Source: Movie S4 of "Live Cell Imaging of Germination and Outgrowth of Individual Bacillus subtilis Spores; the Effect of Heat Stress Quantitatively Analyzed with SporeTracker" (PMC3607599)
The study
The authors built a closed, air-containing slide chamber and image analysis software to follow single spores of the aerobic bacterium Bacillus subtilis over hours, and to test what a wet-heat stress does to them.

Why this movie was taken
It is the control without the 85°C heat stress. Spores of laboratory wild-type strain 1A700 (trpC2) were heat-activated (70°C, 30 min, in water), then placed between a thin agarose pad and a cover glass at 37°C. The pad holds defined minimal MOPS medium with the germinants AGFK (L-asparagine, glucose, fructose, potassium chloride). Single-panel phase contrast, 100x objective, no fluorescent marker: dormant spores look bright, and loss of that brightness is the readout for germination. The dark area is used to measure growth. The paper gives one frame per 30 s or 1 min for 4 to 5.5 h, depending on the experiment; the interval of this 241-frame file is not stated. No clock or scale bar is visible.

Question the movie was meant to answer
What does each individual spore do after exposure to germinants, when, and how much do spores in the same field differ?

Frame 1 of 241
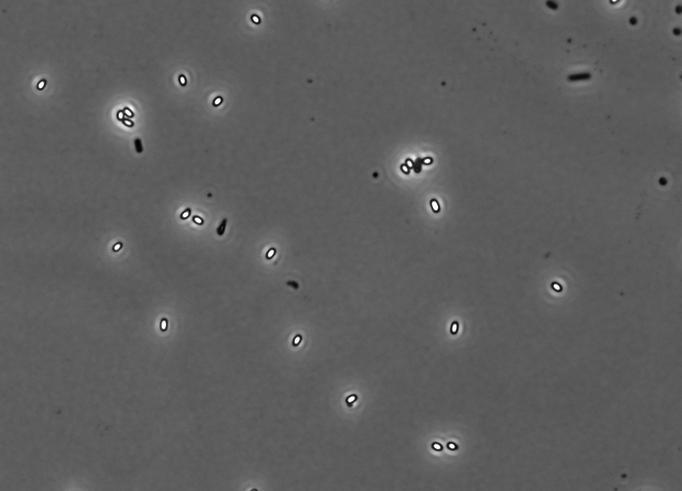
Each bright oval is a dormant *Bacillus subtilis* spore. Its core is dehydrated and packed with calcium-dipicolinic acid (CaDPA), which makes it highly refractile in phase contrast, and it sits inside a peptidoglycan cortex and a protein coat. Work elsewhere shows that the AGFK mixture acts through the GerB and GerK receptors in the inner membrane, which cooperate. The spore then releases ions and CaDPA, lytic enzymes degrade the cortex, and water swells the core, so the spore turns phase-dark. Metabolism restarts, and the cell must rebuild itself, shed its coat, elongate and divide. The 70°C activation primes germination but does not trigger it. The movie asks when each spore passes these steps, and how far neighbours sharing the same medium differ.

At this point nearly the whole population is still dormant: about two dozen spores, mostly single with a few pairs and clusters, keep bright cores. Germinants are probably already reaching them, but the early ion fluxes would not show here. A few dark bodies are already present, including a rod, a tapered cell and one within a cluster. They could be spores that germinated early, leftover vegetative cells or dead remnants; only later growth can separate these.

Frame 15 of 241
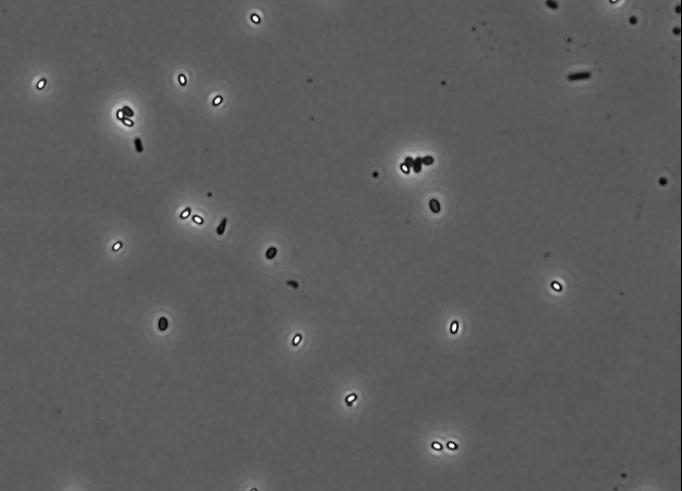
Germination has begun, one spore at a time. Six of the roughly two dozen spores lose their bright cores: three by frame 6 and three more between frames 10 and 13. Each drop takes no more than about three frames, whereas the wait before it varies widely. This fits an all-or-none commitment followed by rapid CaDPA release and water entry. The lone spore below the central cluster turns grey first, then darkens further over several frames, probably as cortex hydrolysis lets its core take up more water and expand.

Touching spores do not switch together: two of three in the central cluster have germinated, but only one in the other triplet. Since they share nearly the same medium, the difference probably lies within the spores. In other work, germinant receptor number and degree of activation influence this lag.

No germinated spore has elongated yet. The bodies that were dark at the start have not grown either, which makes actively growing vegetative cells less likely.

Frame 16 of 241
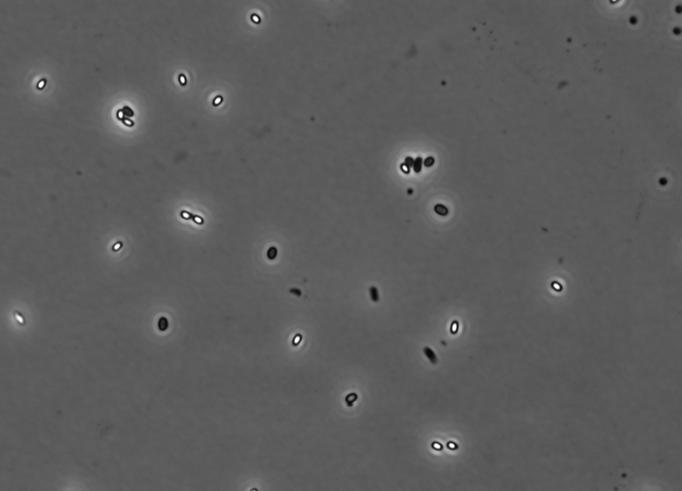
One more spore commits to germination. The spore in the lower centre, with a small dark appendage, has a bright core in frame 15 and a grey one by frame 16. Most of the optical change takes a single frame interval, consistent with abrupt CaDPA release and water entry. It is still paler than the spores that germinated earlier, so cortex hydrolysis and core swelling are probably incomplete. The other bright spores that can be followed stay dormant, so the lag still varies from spore to spore.

The loose bodies also shift. The dark rod, the tapered cell and the body beside the left triplet leave their places, and two dark bodies and a dormant spore appear elsewhere. One spore of the central-left pair and the germinated spore below the central cluster turn. Because a dormant spore cannot swim, a brief flow of liquid under the pad is likelier than motility. The loose dark bodies can no longer be matched with confidence, so their later growth may not settle what they were. The dark body within the central cluster keeps its place among its neighbours and can still be followed.

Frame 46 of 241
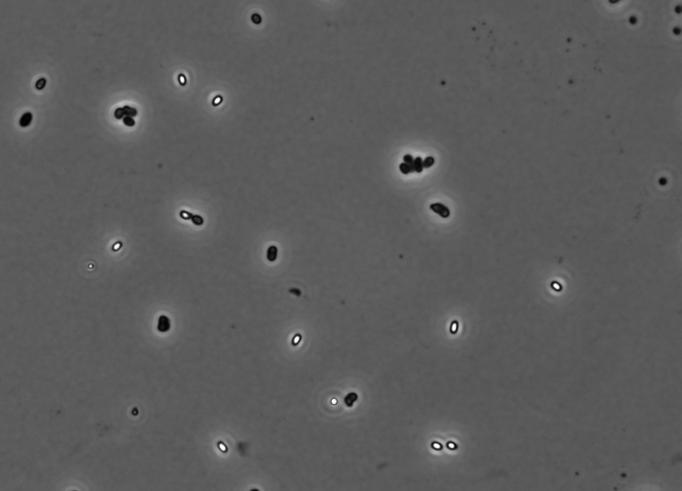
Germination continues spore by spore, and the earliest germinators are now moving toward outgrowth. Six more spores lose their bright cores: the top spore and one of the central-left pair at 28-29, the last dormant spore of the central cluster at 32, the two remaining in the left triplet at 26 and 36, and the far-left spore only at 44. The lower-centre spore has now darkened fully, as expected if cortex hydrolysis and hydration follow CaDPA release. The pair's other spore is different: its core only begins to dim at about 43-46, without an abrupt drop, so its CaDPA release or hydration is probably slow. About nine of the original spores remain bright.

The flow of loose bodies lasts until about frame 25. It leaves a dark body below the far-left spore (by 17), a fifth solitary dormant spore near the bottom edge (by 18) and a small bright particle beside the lower-centre spore. These newcomers lack an observed early history, so the dark one's germination time is unknown.

The two early singles left of centre gradually enlarge and become blockier. This probably reflects renewed metabolism and wall synthesis, with one perhaps breaching its coat. The spore below the central cluster also lengthens, but its tapered end appeared by frame 21, while loose bodies were still shifting, so turning or an attached particle could contribute. No division is visible.

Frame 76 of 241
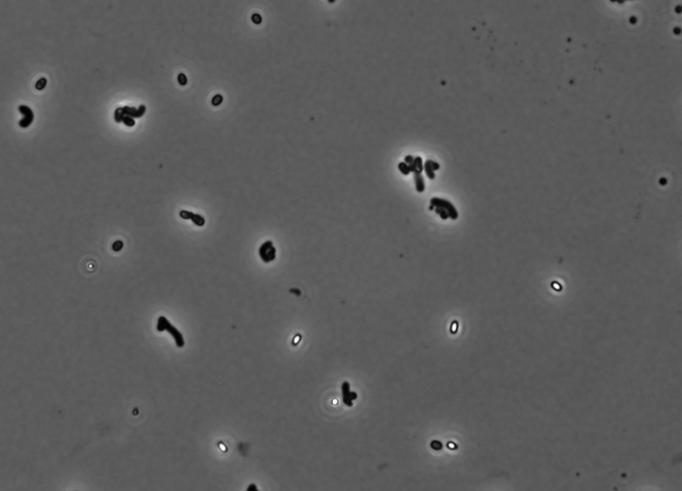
The earliest germinators now enter outgrowth, while late neighbours are only germinating. After the long ripening phase, in which metabolism and protein synthesis probably restart, the cells extend by wall synthesis and push out of their split coats. The lower-left single lengthens into a curved rod from about frame 51, with a blocky end that is probably retained coat. The dark far-left newcomer bends into a C, and the central single curls into a compact loop, as expected if coat remnants still hold parts of an elongating cell. In the central cluster the body that was already dark at the start sends out a rod from about frame 61, so it was probably a viable spore that had germinated before recording began; a second cluster spore bends open between 71 and 76. The spore below them keeps lengthening, so its earlier change was probably at least partly growth. The first-germinated triplet spore and the lower-centre spore also push out short rods between about 66 and 76.

Four more spores lose brightness abruptly, at 50, 51, 55 and 66. The pair's delayed member instead fades over about 25 frames, from 43 to 68, several times slower than any neighbour. Five clear ovals stay dormant. The top spore, dark since 29, has not elongated, so outgrowth timing varies too. No division is resolvable.

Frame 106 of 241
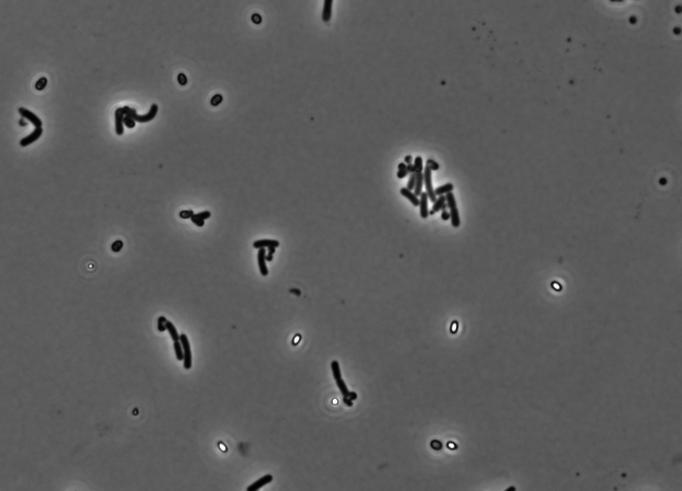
The earliest germinators have completed outgrowth and entered vegetative growth and division, while late neighbours stay dormant or stalled. The lower-left rod kinks at its middle by frame 91, and its two halves slide side by side by 96-106. The central single opens from its loop into an arc, then breaks at a hinge into two rods by frame 101. Rods from the central cluster and the cell below it also kink and multiply, merging into one microcolony. Septation probably preceded each visible kink, with autolysins then splitting the shared wall. The far-left cell's sharp bend suggests division too.

The small bodies left in the central arc and at the lower-left cell's end support the coat-remnant interpretation. One of the central-left pair emerges around frames 91-96, and left-triplet cells keep elongating.

The five clear dormant spores remain bright, with no new germination. At least eight dark spores still have not elongated: six singles including the top one, one in the triplet, and the slow-fading member of the central-left pair. Germination therefore does not ensure prompt outgrowth.

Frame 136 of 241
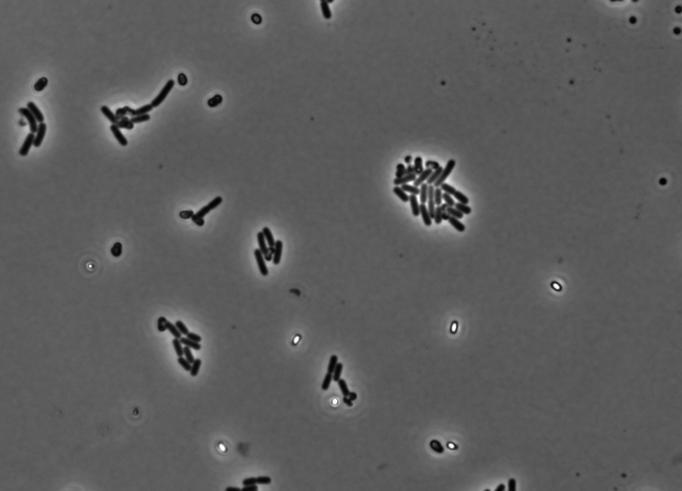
Cells that grew out early are now in repeated division, while several laggards are only starting outgrowth. The central single's two rods each kink and split by about frames 116-121, giving four cells lying side by side, roughly 15-20 frames after the first visible separation. The lower-left lineage reaches about eight cells, and the far-left pair about four. The rod beside the lower-centre ring breaks at frame 111, and its halves slide past each other before another cell separates. Cells separate abruptly after slow elongation, probably because growth strains a septum that autolysins are weakening. Confined under the pad, the central microcolony spreads as a single layer of locally aligned rods, while small coat-like bodies at its upper edge do not grow.

Of the stalled dark spores, the one right of the left triplet becomes two-lobed, and three others enlarge, so they were delayed rather than dead. The top spore and one near the triplet remain unchanged. All five dormant spores stay bright, though neighbouring lineages are several divisions ahead.

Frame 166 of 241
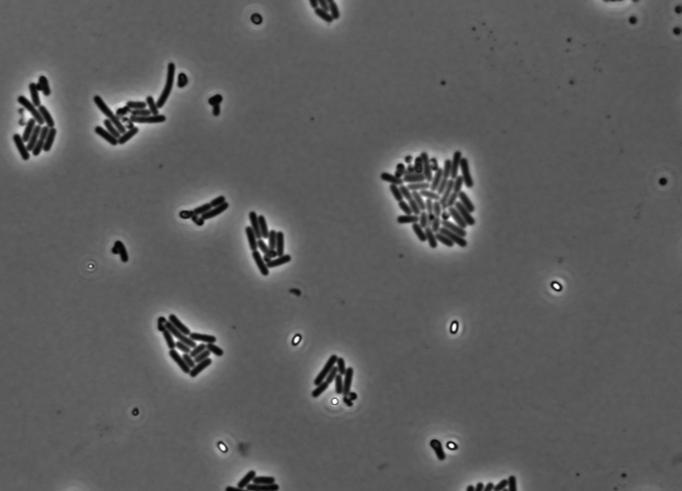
The laggards now complete outgrowth while older lineages divide again. The dark spore right of the left triplet pushes a short rod from its lobed body by about frame 151. The dark spore left of centre and the one touching the lower-right dormant spore extend rods more gradually, and the upper-left one emerges by 161 beside the far-left colony. The body nearest the triplet turns angular, perhaps beginning outgrowth. The top spore keeps its oval shape but is about a tenth larger than before, perhaps the first sign of swelling. The slow-fading member of the central-left pair has not grown.

The central single's four cells reach about eight only by 156-166, some 40 frames after reaching four. The earlier 15-20 frame gap therefore understated the cycle, because first separation may lag septation. Dark area, which does not depend on separation, doubled every 40-50 frames between 110 and 140 in three isolated lineages, but every 29-37 frames between 140 and 165, so growth is accelerating. In the central-left pair's lineage, a rod hinges by 141-146 and folds side by side by 161, so its daughters stay attached at one edge after abrupt splitting. One left-triplet cell grows into a long curved rod without separating, perhaps with hidden septa.

All five dormant spores remain bright beside crowded colonies, so growing neighbours have not triggered them.

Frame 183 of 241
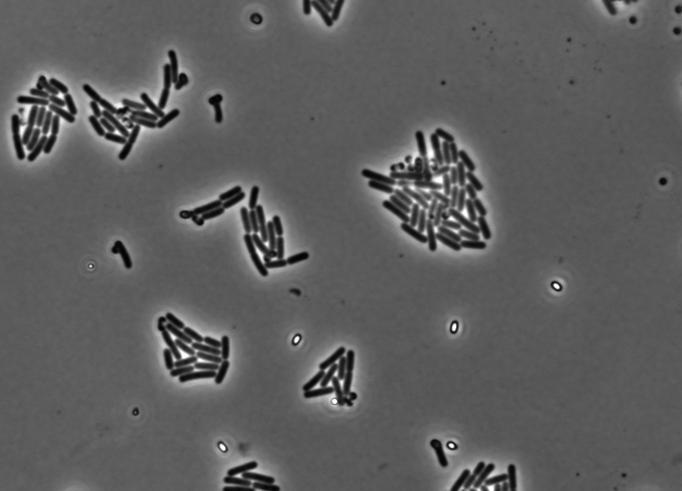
The older lineages keep dividing, and the long curved rod of the left triplet confirms that it hid septa. Its upper end kinks by about frame 175, and by 183 it lies as about three offset rods, so septation had run ahead of separation. In the central single's lineage, one outward-pointing rod lengthens steadily, then hinges into two end-to-end cells by 180-183. That lineage rises from about 8 to 12-13 cells in 17 frames. Three isolated lineages also double their dark area in about 23-30 frames over this stretch, against 40-50 around frames 110-140. Growth itself has sped up, therefore, besides separations coming in bursts. The cells may be adapting their metabolism after outgrowth; a shared change in conditions could do the same.

In the central microcolony, growth pushes cells outward and a rod passes between the inert coat-like bodies. At the lower-left colony's edge, end cells turn across their neighbours, probably as confined growth buckles the rows.

The three late rods near the triplet, left of centre and beside the lower-right dormant spore lengthen without visible division. The angular body nearest the triplet starts outgrowth, pushing out a short process by about 178-183. The top spore is still oval but about a fifth larger than before frame 136, so it is probably swelling slowly. All five dormant spores are unchanged.

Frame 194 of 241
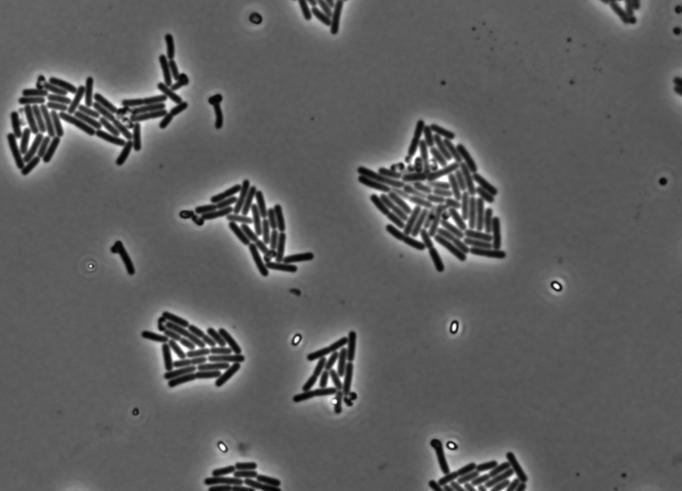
Growth and division now bring separate lineages into contact. The far-left and left-triplet colonies close the gap between them by about frame 189 and then pack together. The central-left pair's lineage meets the central single's when the latter's upper end cell tilts against it by 185, and rods from the two interleave by 194. Probably elongation and the swing of separating cells carry them together, since the rods show no swimming. From here, dark area around these sites no longer reports one spore's progeny.

Separation remains fast compared with elongation: a long rod at the triplet colony's lower edge kinks by 185-187 and is two angled cells by 189. Peripheral cells also turn outward at the lower-left colony and project from the central microcolony, consistent with growth pressure escaping at the edges.

The spore nearest the triplet, dark since about 66, now clearly grows out: a short rod extends from its rounded coat by 186-189. The three older late rods lengthen without visible division, and the lower-right one is now reached by the neighbouring colony. The top spore goes on swelling slowly, to nearly a third above its earlier area. The five dormant spores are unchanged, so crowding has still not triggered them.

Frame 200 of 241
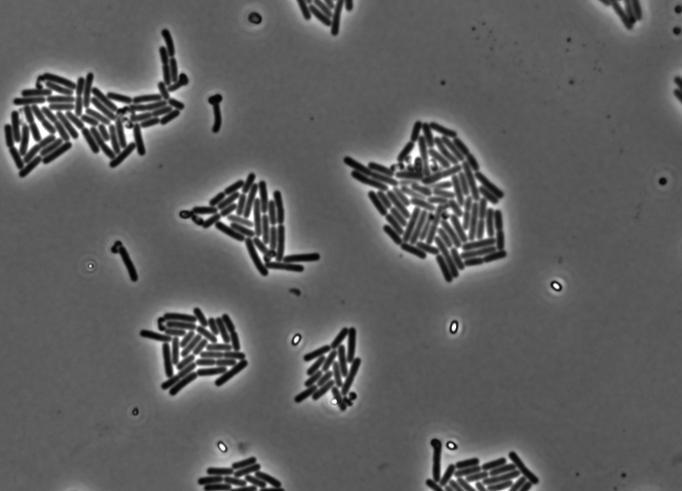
Septa laid down earlier now open in several lineages within a few frames of each other, and each split quickly rearranges the packing. In the colony with the coat-like body at its lower right, two long outer rods become four cells by frame 199-200, and the lower pair folds side by side. The rod projecting below the central microcolony doubles at 197, and rods at the triplet colony's lower edge hinge and stack by 198-199. Beside the hook-shaped empty coat of the central-left pair, two rods break at 198-199 and their halves splay apart. Daughters probably snap and pivot because elongation has loaded the joint before autolysins finish cutting it. The ring-like body next to that coat is the pair's slow germinator, still without any outgrowth.

The neighbouring colony probably pushes the lower-right late rod, which swings upright around 197-198, apparently pivoting at its swollen, coat-bearing end. The left-of-centre late rod lengthens clearly, the one near the triplet slightly; neither visibly separates. The top spore is slightly larger again but has no rod. All five dormant spores remain unchanged, so heterogeneity persists.

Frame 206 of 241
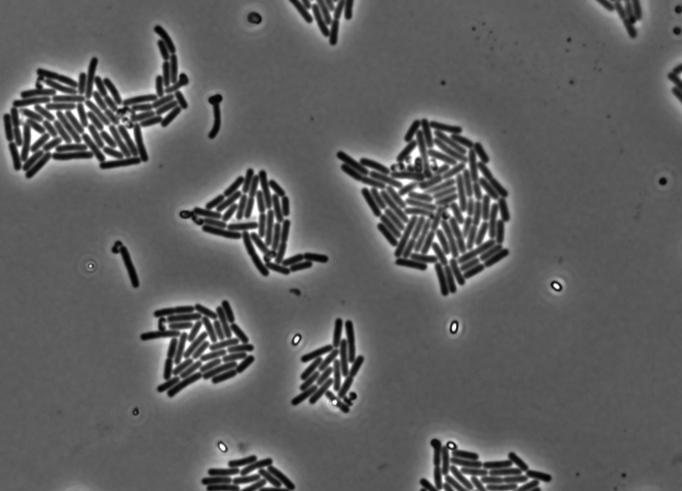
Paired septation now shows clearly in the central single's lineage. Of its two long rods projecting side by side, the lower shows a joint at 202 and hinges by 203-204; the upper is notched at 203-204 and bends sharply by 206. They are the two end-to-end cells that formed around 180-183, so sisters reach separation within about two frames of each other, some 20-23 frames later. Septa of similar age probably give way together. Outer rods in the lower-right colony and in the colony with the coat-like body also become two cells.

Between splits, growth reorganises the packing. The merged far-left and triplet colonies fill the notch along their lower edge as rods there turn from oblique to nearly parallel to the margin, probably driven by cells elongating behind them. In the colony with the coat-like body, an oblique upper rod swings upright beside its neighbour by about 205.

The lower-right late rod shows a possible joint by 206, perhaps its first division, although an abutting neighbour could mimic this. The other two late rods lengthen slightly without separating. The top spore keeps enlarging, now nearly half again its earlier area and slightly longer than wide. All five dormant spores remain unchanged.

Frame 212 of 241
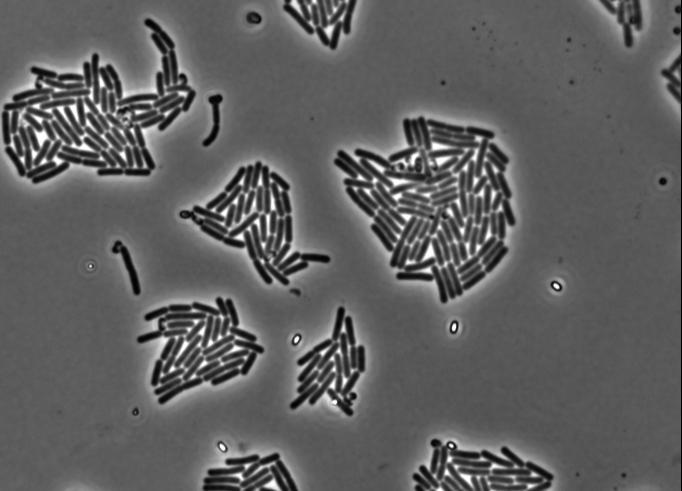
Cell separation and buckling dominate this interval, so the colonies reshape more than they gain new contacts. In the merged far-left and triplet colony, the long rods along the lower and right edges each become two cells. The long rod beside the central-left pair's hook-shaped coat and one at the lower edge of the merged central colony do the same, as septa formed earlier are split.

In the central microcolony, an oblique rod above the coat remnants swings upright by frame 209, making three parallel rods. The outer tier on its left flank shifts and splays. Openings between rods there suggest that growth pressure rotates whole cells once the rows can no longer lengthen straight.

The late cell nearest the triplet slips out of its shell by about 209, leaving an open, hook-shaped coat behind. The late rod near the triplet lengthens and bends more, and the left-of-centre one also lengthens; neither clearly separates. Beside the lower-right dormant spore, the late rod's upper part now looks like a short, offset cell, strengthening the case for its first division, though crowding keeps it uncertain. The top spore's slow swelling continues, to about 1.6 times its earlier area. All five dormant spores remain unchanged.

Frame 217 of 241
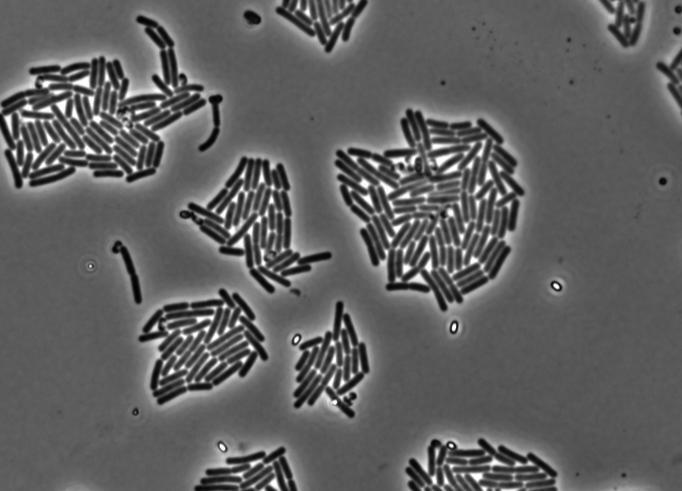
Two more late germinators now reach their first divisions. The left-of-centre late rod shows a notch partway along it by frame 217, and the one near the triplet has a sharper joint where it bends. Both probably carry completed septa that autolysins are starting to split, although neither pair of daughters has come apart.

The top spore at last breaks out. After slow swelling, its grey-centred oval turns evenly dark between 214 and 216, and a blunt dark cell end bulges from one side by 217, when its area is nearly twice that of the long stall. Abrupt darkening with a one-sided bulge fits a cell breaching its coat, roughly 187 frames after the spore lost its brightness. Nearby objects do not darken with it, so focus is an unlikely cause.

Older colonies keep separating and buckling. The lower-left end cell of the merged central colony swings outward at 215-216, and the rod along the lower edge of the central microcolony becomes two cells. In the colony with the coat-like body, an outer rod splits and one daughter pivots until it nearly touches a dormant spore. That spore stays bright, as do the other four.

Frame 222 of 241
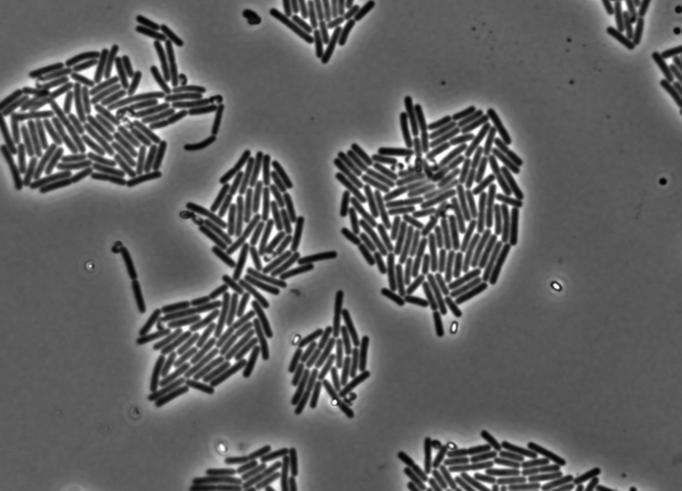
The first divisions of the laggards are now visible as separations. The late rod near the triplet splits at its joint, its lower daughter pivoting to a steep angle by about frame 221-222, while the left-of-centre rod shows a clearer gap between two nearly aligned daughters. In both, autolysins are probably cutting the septum suspected at 217.

Cells at the bottom of the merged central colony reach the lower-left colony by about frame 220 and interleave by 222, probably pushed by growth on both sides. The merged far-left and triplet colony also reaches the coat-bearing end of the late rod near the triplet.

In the central microcolony, the rod along the lower edge separates and folds. A neighbouring rod splits, one daughter jutting beside a dormant spore that stays bright.

Two other dormant spores blur and dim from 219, but a nearby non-growing dark body blurs too, so local defocus is likelier than germination. The top spore continues its outgrowth: a blunt rod end now projects beyond the lobe that is probably its coat.

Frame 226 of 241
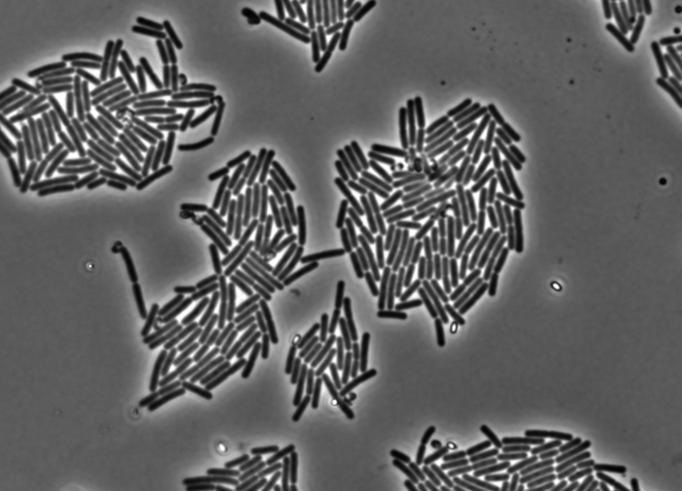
The crowded lineages keep relieving growth stress by separating and realigning, and another gap between colonies closes. At the base of the merged central colony, oblique rods swing into a tight stack of parallel cells, mostly between frames 222 and 224, probably because they are squeezed against the lower-left colony. The rod jutting from that merged colony reaches the central microcolony by about 225-226, apparently through elongation and pushing at its base.

Older septa open too: a rod beside the remnants of the central-left pair hinges at 223-224, and its outer daughter swings alongside the ring-like spore that germinated slowly and has never grown out. A rod on the upper flank splits and splays.

The lower-right late rod now bends into two clearly offset cells, confirming the suspected first division. The left-of-centre late pair is just meeting the lower-left colony. The top spore's new rod lengthens away from its lobe, on the side opposite a neighbouring rod that has just touched it, so this is its own outgrowth. The two blurred dormant spores have not turned dark, which favours defocus over germination; the other three stay bright.

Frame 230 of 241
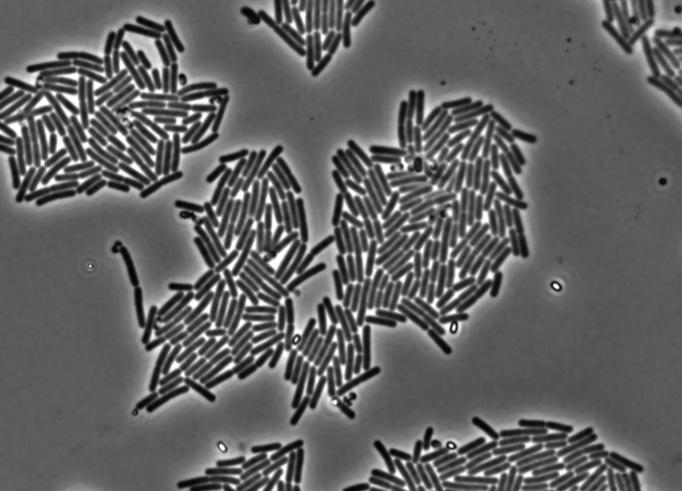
Continued growth now joins most of the neighbouring lineages into one contact network. Rods projecting upward from the colony with the coat-like body meet the central microcolony around frames 228-229 and pack against its lower left edge by 230. On its other flank, this colony closes on the merged central and lower-left group, leaving the dormant spore between them hemmed in.

The bridging rod tilts from nearly level to oblique and kinks by 230. Its ends are probably being squeezed by both colonies, so a weakened septum bends first. Nearby, cells in the merged group turn into a stack of crosswise rods, relieving similar compression. The lower daughter of the late rod near the triplet pivots against its neighbouring colony, narrowing the open pocket there.

The blurred dormant spore near the bottom edge is sharply bright again at 228 and 230, confirming defocus rather than germination. The enclosed one varies with focus too, but has not turned dark. The top spore's rod keeps extending from its coat-like lobe.

